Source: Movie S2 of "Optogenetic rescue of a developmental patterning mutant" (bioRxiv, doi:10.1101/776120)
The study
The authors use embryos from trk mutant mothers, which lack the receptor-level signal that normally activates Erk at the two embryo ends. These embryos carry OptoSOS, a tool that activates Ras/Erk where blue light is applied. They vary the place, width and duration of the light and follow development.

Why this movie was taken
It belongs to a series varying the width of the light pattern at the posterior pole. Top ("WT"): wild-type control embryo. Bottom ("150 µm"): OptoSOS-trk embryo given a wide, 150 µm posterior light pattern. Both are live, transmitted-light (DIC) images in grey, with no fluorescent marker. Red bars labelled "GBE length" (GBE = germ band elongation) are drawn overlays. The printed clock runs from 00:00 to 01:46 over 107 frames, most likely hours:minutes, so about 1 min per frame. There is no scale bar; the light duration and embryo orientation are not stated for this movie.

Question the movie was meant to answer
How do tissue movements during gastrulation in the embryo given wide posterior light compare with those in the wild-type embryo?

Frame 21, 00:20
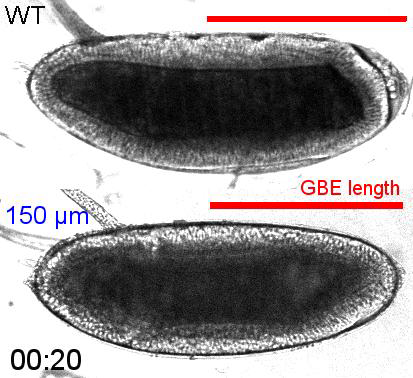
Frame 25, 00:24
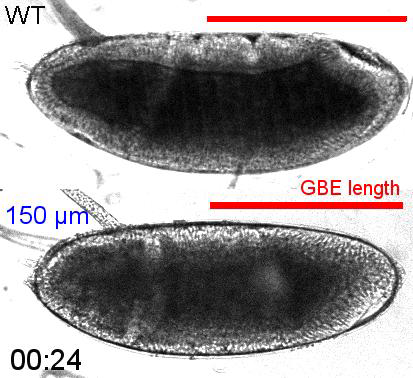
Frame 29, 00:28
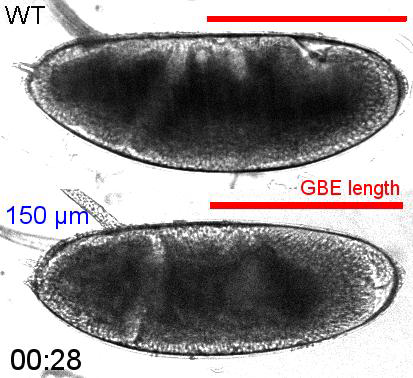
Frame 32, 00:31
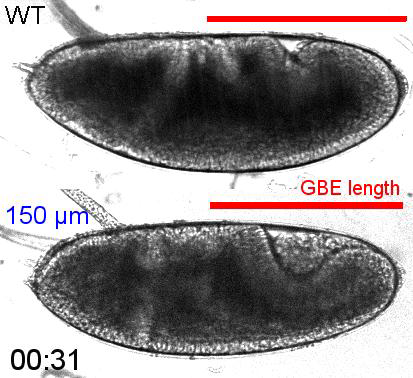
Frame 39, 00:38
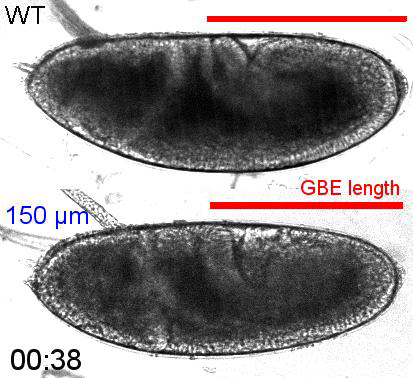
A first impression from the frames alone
Abrupt change from a nearly symmetric tall-cell cap to a deep dorsal cup. Seen: at frames 28-29 very tall cells fan around the pole and the small gap sits at the pole itself. By frame 31 a broad cup with a steep front wall lies on the dorsal side. The wild-type plate tilts progressively from about frame 19 to frame 28. Inference: contraction over a wide Erk domain may first load the tissue without bending it dorsally, then snap when the ventral germ band pushes or the sheet reaches a buckling threshold. The alternative is serious: the embryo may roll about its long axis inside the eggshell and bring a lateral cup into view. A stationary cephalic furrow does not exclude this, because that furrow rings the embryo and would look similar after a roll.

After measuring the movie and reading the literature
Oversized gut pocket folds in almost at once
In one fly embryo given a wide patch of growth-signal light at its tail, the future gut stayed a nearly symmetric cap for minutes and then appeared as a deep pocket on the back within about two minutes, while nearby yolk briefly moved about three times faster than before or after; why is untested, and the single view may exaggerate how sudden it was.

What cannot be tested comes first. There is one embryo with wide light, one focal plane and no myosin or force data, so the cause of the event is untested; the only other movie is too coarse in time.

In a wild-type fly embryo the future posterior gut is a plate at the tail that tilts onto the back and folds inward as the germ band extends behind it. The embryo here lacks the natural terminal signal and received Ras/Erk activation over a wide posterior region instead. The first reader noticed that its cap stayed nearly symmetric and then appeared as a deep dorsal cup.

The pixels support this in 1 of 1 embryo. Through frame 28 tall cells fan around the pole. A small pocket opens in frame 29 and enlarges in frame 30; in frame 31 a full cup lies dorsally. The yolk border gives an independent clock. With the same tracker in both embryos it moves 10, 14 and 9 pixels per frame over three intervals and 2-6 in the other 13; wild type stays at 1-6 in all 19 usable intervals. One wild-type interval is lost to an acquisition jump, so a one-frame burst could hide there, and the peak match in the light-treated embryo is the poorest.

That wild-type jump serves as a positive control: it collapses anterior correlation from 0.92 to 0.40. The lower embryo shows no such collapse, arguing against a splice, lost time or refocus. The anterior interior shifts vertically by at most one pixel per frame, where a synthetic four-pixel shift is recovered, and a dorsal fold stays on the top edge. A large roll is therefore unlikely. Evidence on the other side: the ventral head cortex decorrelates by up to 5 SD, the cephalic furrow loses its tilt and its ventral limb drifts 2 pixels per frame vertically. A small roll or twist remains possible. That limb also starts moving posteriorly at frames 30-31, as expected if the event coincides with germ-band flow.

Stored load and a buckling threshold are inference. The plane is probably off the midline, so a cup deepening unseen could exaggerate the jump.

The authors report the abnormally large invagination and its normal final elongation, and state that tissue speed is unaffected. The Fig S4 image could not be opened. The nearest paper opened describes abrupt, buckling-like folding in the ventral furrow; what is left as new is a fast transition in posterior gut under a widened signal, in one embryo. The likeliest reading is a short real acceleration at germ-band onset, sharpened by the view; a width-dependent snap stands at about one in six.

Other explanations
1. Mostly optical, about 25%: a smoothly deepening midline cup enters the plane suddenly. Explains the full depth at first appearance; less easily the speed change of yolk, dorsal fold and furrow together. Needs 3D data, not available.
2. Whole-embryo roll, about 10%. For: furrow tilt is lost and reversed, ventral furrow limb shifts 2 px/frame vertically at 31-34, anterior ventral cortex decorrelates. Against: anterior interior vertical shift is 0, 0, 1, 0 px at 29-33 and a synthetic 4 px shift is recovered there; a dorsal fold stays on the top edge (x 228, 223, 214, 209 at frames 29-32); germ band later follows that edge. Transmitted light mixes both sides, so a small roll or posterior twist is not excluded.
3. Splice, lost time or refocus in the lower panel, about 3%. Against: static debris correlation 1.00; anterior correlation 0.87 at 30-31, its one-frame value; the same measure detects the WT jump.
4. True elastic buckling after loading, about 15-20%, a version of the best reading rather than a separate share. For: ventral-posterior flow toward the pole (+1.4 to +2.7 px/frame at 24-29) that stops at 29-30 and the burst. Against: no stress test, precursor pocket, n=1.

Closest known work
Nearest opened: PMC9187723: the ventral furrow forms abruptly while myosin and apical area change smoothly, explained as embryo-scale buckling. Same: sudden bending. Differs: ventral mesoderm, normal embryos, 3D. Left as new: a fast transition in posterior gut under a widened signal, 1 embryo, mechanism untested.
PMC8896829 (opened): mesoderm bistability compared with snap-through; different tissue, tested optogenetically.
PMC4636290 (opened): endoderm invagination starts 1.5-3.5 min before germ-band extension in wild type, later becomes cup-shaped and appears to drop from the surface. Same tissue and coupling, normal domain.
PMC7054018 (opened): review; Fog, mechanical relay, vitelline attachment.
PMC8985608 and PMC5289754 were not readable, so prior description there is not excluded. PMC12527943, PMC13060839, PMC6006163 seen as abstracts only.

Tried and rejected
Splice, lost minutes and refocus in the lower panel: rejected with the WT jump as positive control. Large whole-embryo roll: disfavoured. Dense optical flow at the pole across 30-31: not trusted, tissue decorrelates. Minimum tracker in WT deeper bands: unreliable, replaced by a check. Cephalic-furrow picks at x=110, and x=170-189 in the top band at frames 31-33 and 36, are misses; pale-yolk tracker fails after frame 30. The vertical-shift part of a check crashed and was rerun as a check. Searches for curvature-driven dorsal movement and germ-band twisting gave no direct hit.

